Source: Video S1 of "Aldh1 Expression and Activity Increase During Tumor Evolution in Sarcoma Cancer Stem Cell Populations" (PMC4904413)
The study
The authors use human bone marrow mesenchymal stromal cells transformed with defined oncogenic events as cell-of-origin models of sarcoma, and compare them with cell lines derived from the xenograft tumours they form. Both are grown as attached cultures and as floating spheres (tumorspheres).

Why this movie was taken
To monitor the sphere-formation process in T-5H-FC#1, a xenograft-derived line carrying hTERT, HPV-16 E6 and E7, SV40 small T antigen, H-RAS-V12 and FUS-CHOP. In the sphere assay, cells are plated at low density on a non-adherent coating in serum-free medium with EGF, bFGF and 1% methylcellulose. The images are greyscale, with no fluorescent marker displayed. Each frame is a mosaic of adjacent fields merged by the imaging system, so straight seams and brightness steps between tiles are imaging artefacts. The large curved band is not identified in the paper. Images were taken every 8 h during 6 days; no clock or scale bar is visible, and the 21 frames do not exactly match that schedule.

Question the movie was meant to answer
How do the plated cells behave over several days, and how do any multicellular spheres arise?

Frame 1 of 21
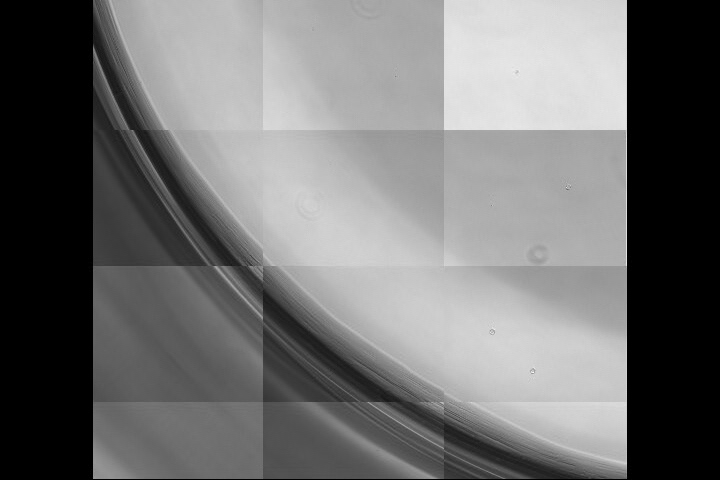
These are transformed human mesenchymal stromal cells, passed once through a xenograft tumour and now denied a surface to grip. Normal stromal cells need adhesion: integrin contacts sustain survival and cell-cycle entry, and without them cells usually arrest or die by anoikis. From other work, this line's oncogenes should loosen that dependence: hTERT maintains telomeres, E6 and E7 disable p53 and RB, small T inhibits PP2A, and H-RAS-V12 supplies constant growth signalling that EGF and bFGF can reinforce. FUS-CHOP, the myxoid liposarcoma fusion, disturbs transcription and adipocyte differentiation. The experiment probes which cells can survive and proliferate alone, and whether a sphere grows from one founder by division or is assembled by cells colliding. In breast tumour cells, viscous methylcellulose made such aggregation rarer but did not stop cells drifting (PMC7865010).

At this starting point the cells are sparse and apparently single. A few small, round, refractile bodies lie many cell diameters apart, with no spreading or protrusions, as expected of unattached cells. Smaller specks may be debris or dead cells, and the blurred rings are probably cells or debris still above the focal plane, so the founders in view are an incomplete set. No sphere is visible. The curved band is probably the well's edge. Roundness alone cannot tell viable founders from dying cells.

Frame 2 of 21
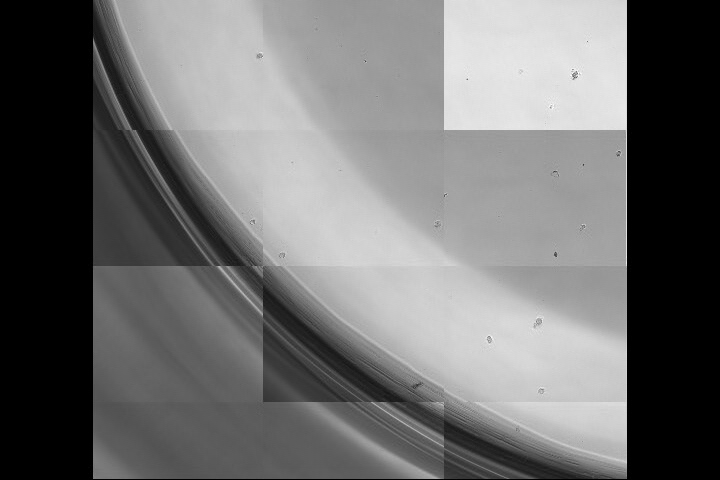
The cells are probably sinking through the methylcellulose and collecting near the bottom of the well. About a dozen cell-sized bodies are now sharp where only four or so were before, including some beside the well's edge where none had been visible. Division cannot explain this: a human cell cycle takes roughly a day, and daughters would appear beside their parents. The blurred rings have also gone, which fits suspended cells reaching the focal plane; the well's edge is equally sharp in both images, so refocusing is a less likely cause.

The cells remain rounded and mostly solitary, so the coating still appears to deny them spreading. Two bodies look compound: one in the lower group has a smaller partner pressed against it, and another, farther up, is larger with a ragged, granular outline. Either could be an early division, cells that met while settling, or a dying cell shedding fragments.

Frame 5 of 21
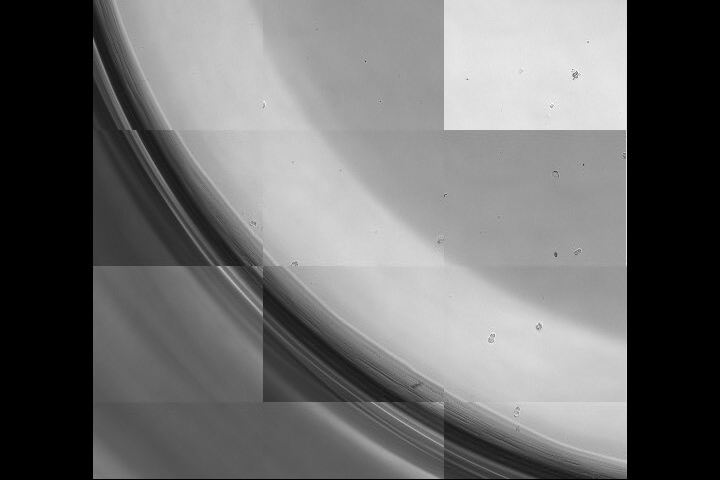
Some founders are probably completing their first divisions without attachment. In the lower group, a solitary round cell became lobed and is now two touching bodies of similar size. Another pair first appeared within a few diameters of where a single cell had been; what is probably the same pair now lies closer to the well's edge. Roughly a day has passed, enough for a cycle, and no neighbour was seen approaching, so division fits better than collision. With images hours apart, a cell settling onto another cannot be excluded. The moving cell beside the dark, stationary body is less clear: it alternates between round and elongated, so its present two-lobed look is not yet a division.

The daughters remain together, probably through cell–cell adhesion, with viscous medium limiting their separation. Other cells stay single, so growth is asynchronous. In one interval three well-separated cells shift together toward the lower rim, so shared drift probably carries some of them.

The compound body in the lower group loses its small partner and about a third of its outline, which fits shedding or contraction, not division. The ragged body neither moves nor grows, so it is probably dead or debris.

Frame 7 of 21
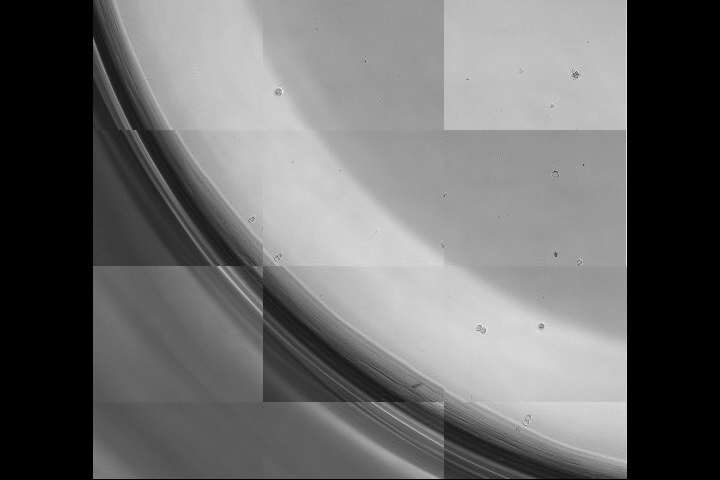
The daughters are staying attached to each other, and another founder has probably divided. In the lower group the doublet turns and shifts, by up to about three cell diameters in one interval, while its two lobes stay together; the pair near the lower rim moves less and also stays joined. Such shared movement suggests real cell–cell adhesion, though viscous medium could help confine them. The second of the two units higher along the rim, small and apparently single at first, now shows two lobes; no neighbour was seen joining it, so division is likely, although a tile seam partly hid it in the two images before. The lower group's neighbour remains single, so founders still differ in timing or fate.

The moving bodies travel in different directions, with one cell in the middle going toward the rim as the lower doublet goes away from it, while the ragged, ring-like and dark bodies stay fixed. One uniform flow fits this poorly. Weak, unspread motility is possible, but so is local drift past objects stuck to the bottom, so movement alone does not mark the living cells. No clusters have merged, but mobile cells mean collision remains possible.

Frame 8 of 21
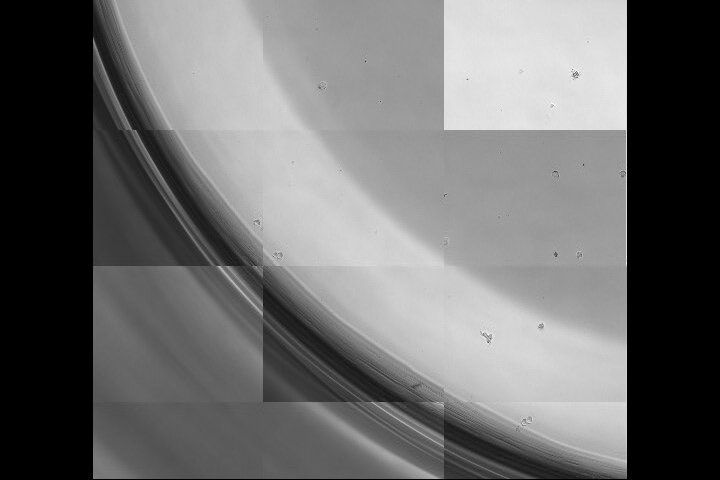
The cells are still travelling rather than clearly adding to their colonies, and one doublet now looks active. In the lower group its two round lobes have given way to an irregular outline with a narrow arm, and the whole unit has shifted about a cell diameter. Ras-driven actin remodelling could produce such a protrusion even on a poor substrate, but blebbing, early death or an added cell could look similar; whether it rounds up again will help separate these.

The single cell far up near the rim has moved roughly four of its own diameters, while the ragged, ring-like and dark bodies have not moved. Crawling or rolling along the bottom could cover that distance between images, and so could local drift. A cell is back at the field's inner edge, probably the one that was there in the early images and then left the view. The doublet at the lower rim has turned but remains joined, and the newer doublet higher along the rim now shows two clearly rounded lobes. The lower group's single cell has stayed in place, which does not by itself show that it is dead.

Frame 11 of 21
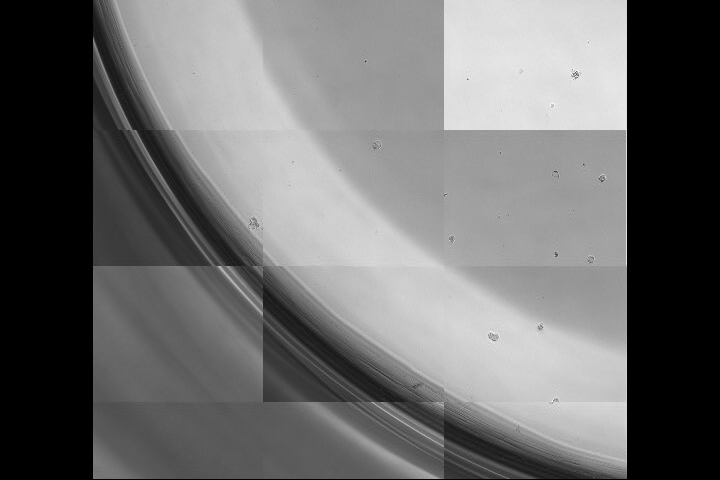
Collision has probably now joined the clonal route to growth. The two units beside the well's rim stayed separate, several cell diameters apart, until the image before this one; now both positions are empty and one larger, lobed cluster lies between them, with an outline close to the sum of the two. Meeting and adhesion explain this better than division, which could not vacate both sites, although one unit leaving focus is possible. One partner had itself gone from a small single cell to a doublet about twice the outline before meeting, so division probably preceded assembly. This cluster may therefore descend from more than one founder. In breast tumour cultures, cells drift even in methylcellulose and build up at the well's edge (PMC7865010), so drift could have brought these units together as well as motility, with cell–cell adhesion then holding them.

The lower group has drawn in its arm over successive images and compacted into a rounded, knobbly cluster, perhaps of three or four cells. That reversal makes early death less likely and suggests actomyosin contraction and adhesion are rounding it up; division may have added cells, but none is caught dividing. Its single neighbour remains single. The lower-rim doublet, still joined, has left the rim. Other cells travel on different paths, and the one at the inner edge partly doubled back, which argues against uniform flow.

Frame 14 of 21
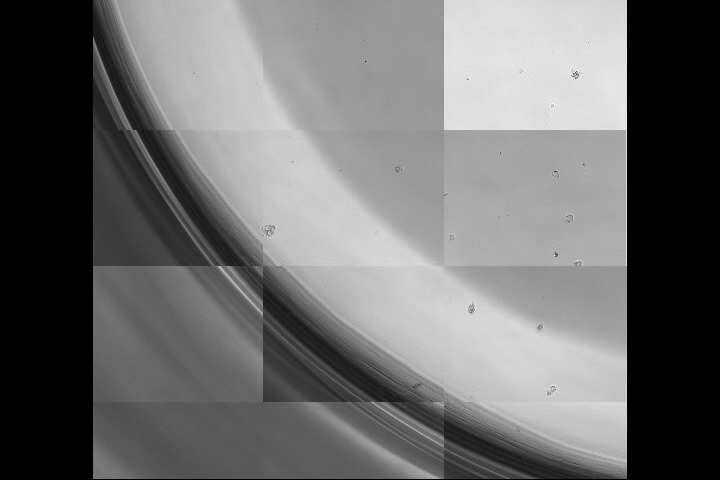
The cells are separating into units that keep travelling and units that have come to rest. The probable merger product beside the rim loosens into distinct lobes, then draws into a rounder cluster and moves along the rim as one unit. Surviving that movement supports real adhesion; its slightly larger outline may reflect growth, division or flattening.

The lower-rim doublet, which had been travelling, stops at the start of this interval and then keeps both its place and its shape. The lower group travels a few cluster diameters, then also stops, while it extends a narrow arm and largely retracts it. Extension and retraction suggest active actomyosin remodelling, though a loosely attached or blebbing cell could look similar. The cell near the field's middle, at rest since a little earlier, has become smaller, perhaps dying. Firm sticking to the bottom, arrest or early death could each stop a unit.

One mobile cell lies close to the fixed ring-like body and leaves without sticking, so proximity alone does not build clusters, especially if that body is dead. In the last interval this cell, the rim cluster and a third distant cell all shift in nearly the same direction, which points to shared drift carrying units that are not stuck down.

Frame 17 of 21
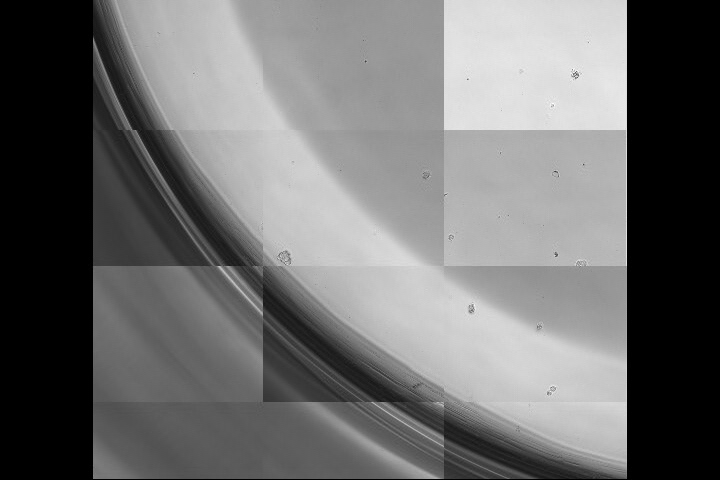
A second probable collision has joined neighbouring cells, strengthening the case that these clusters are partly assembled. The mobile cell that left the ring-like body without sticking travels on toward the irregular unit near the dark body. In the latest image its own position is empty and that unit is broader and lobed. Adhesion on contact explains this best, but the traveller could have left the view, and a tile seam cuts across the cluster, hiding its full shape. Both partners were somewhat larger than when first tracked, so each had probably grown before meeting. Before this, the traveller and a distant round cell twice moved almost parallel, so shared drift may have helped deliver it.

The rim cluster keeps moving along the well's edge, changing from compact to elongated and lobed and back to rounder. It stays whole, so adhesion is outlasting the rearrangement, and its outline has grown by about a third in a day, which favours proliferation or cell enlargement, though no division is resolved. The lower group and the lower-rim doublet, by contrast, now keep the same place and nearly the same shape, without net growth, so persistence as a unit does not guarantee proliferation.

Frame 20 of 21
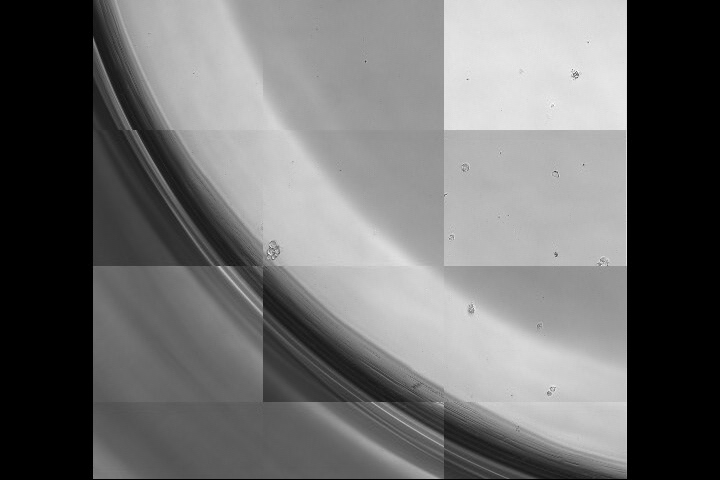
The two probable merger products are behaving as living, cohesive aggregates, but neither has matured into a compact, smooth-edged sphere. The second, clear of the seam for one image, proves to be one broad, multicellular cluster whose outline matches the sum of its two partners, as a merger predicts. It then elongates and moves farther from the fixed dark body as a unit, which supports lasting adhesion after contact rather than a brief encounter.

The rim cluster spreads into an irregular shape, doubles back toward the rim, and now shows roughly half a dozen rounded cells packed like grapes. Its outline is about 1.7 times what it was two days earlier, after the merger, and no further unit was seen joining it. Division is therefore the likeliest source of the added area, although flattening or cell enlargement could contribute and no division is resolved. In carcinoma cells, aggregation in suspension promotes survival and proliferation (PMC2820017), so meeting a neighbour may favour this growth. Weak cell–cell junctions and active cortical contraction could allow such rearrangement without dispersal.

Elsewhere, the round, granular cell that began far up near the rim is still crossing the field without joining anything, while the lower group stays compact and in place. Its single neighbour and the lower-rim doublet show no growth, so only some founders build larger clusters.

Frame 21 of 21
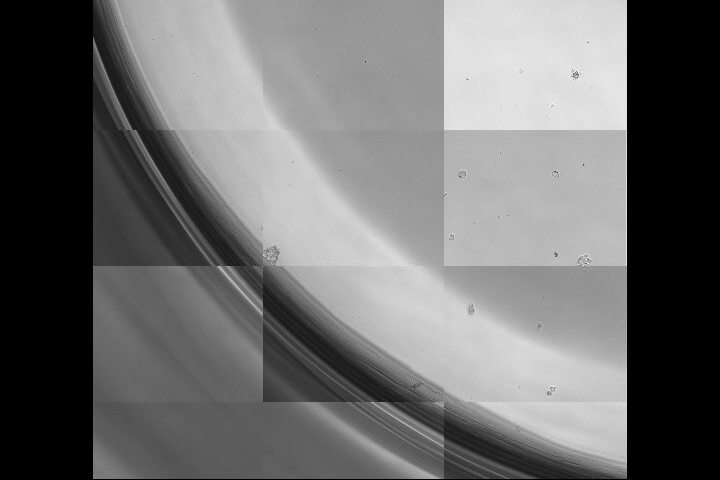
By the last image, the cells have built loose aggregates by adhesion and, in the rim cluster, probably by division too, rather than mature spheres. The second probable merger product has turned back toward the dark body by about one cluster diameter and shows several rounded cells bulging from a shared mass, although a tile seam hides its lower edge. That reversal, while nearby bodies stay fixed, argues against one steady drift; weak collective motility or changing local flow could each produce it.

The rim cluster shifts only slightly toward the wall and becomes less elongated, so its cell outlines are harder to separate. Its overall outline is unchanged, so this looks like cells repacking within the aggregate, perhaps by actomyosin tension, rather than clear tightening or growth.

The lower group and the lower-rim doublet do not change, and the lower group's neighbour is smaller and fainter, so it may be dying. Here, then, the largest cluster probably arose by collision and then proliferation, while the second has not clearly grown since its partners met; size alone cannot establish clonal self-renewal.

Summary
These oncogene-transformed stromal cells are denied firm attachment, so those that persist must avoid anoikis, stay together through cell–cell adhesion, and grow by division or by meeting other cells. At 8 h spacing the 21 frames would span about 6.7 days, so times are approximate. Over the first 8 h or so, sparse round cells settle into view. By about 1.3 days (frame 5), some singles have become touching doublets, probably by division, and a further one appears near the rim by about 2 days (frame 7). Over days 2–3 the doublets move and change shape as units. At about 3.3 days (frame 11), two units beside the rim are replaced by one larger cluster between them, probably a merger. From about 3.7 to 4.3 days (frames 12–14) the lower-rim doublet and the lower group stop moving and stop growing. A second probable merger follows near the dark body at about 5.3 days (frame 17). Both merged clusters move and reshape without dispersing, presumably through adhesion and actomyosin contraction, and the rim cluster's outline grows about 1.7-fold between frames 14 and 20. By the end they are lumpy aggregates, while the resting units have not grown and the fixed ragged and dark bodies are probably dead or debris.

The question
The movie answers this partly. Plated cells stay mostly rounded, and behave differently: some travel, some remain single or paired, and a few join larger clusters. Frames 1–8 support doublets arising from single cells, and frames 10–11 and 16–18 support clusters enlarging when neighbours meet, because each merged outline is close to the sum of its two partners. Frames 14–20 support further growth of the rim cluster with no new unit seen joining. So here the largest aggregates probably arise by a mixture of division and collision, rather than purely clonally. In the companion movie of the same line (Movie S2), a solitary unit beside the rim roughly doubles its outline without a visible partner, so growth without merging also seems possible. No division is resolved, images hours apart miss the contacts themselves, and seams hide some outlines. No compact, smooth sphere forms, so later maturation, self-renewal and stem-cell identity remain untested.

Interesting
First, rounded cells and whole clusters travel and reverse while nearby bodies stay fixed. This could be weak amoeboid-like motility, perhaps Ras-driven, but distant units sometimes shift in nearly the same direction (frames 13–16), and breast tumour cells drift in methylcellulose and gather at the well's edge (PMC7865010). Shared drift probably contributes, and my confidence in active movement is low. Imaging every few minutes with inert beads, with and without ROCK or myosin inhibitors, would separate the two.

Second, contact may be selective: one cell lies close to the ring-like body and leaves (frames 12–13), then probably joins another unit (frame 17). Living cells may adhere while dead ones do not, or the cell may never have touched the first body. My confidence is low. Viability dyes, cadherin staining and cadherin blocking would test it.

Third, units that come to rest do not grow, while most that keep moving do. The lower-rim doublet, formed within the first day, stops at frame 12 and keeps the same shape to the end; the lower group stops by frame 14; and two resting single cells shrink. They could be dying, quiescent or senescent, or stuck to the bottom. I am fairly sure of the lack of net growth, but not its cause. A FUCCI cell-cycle reporter with a death dye, followed by replating single units, would distinguish these fates.

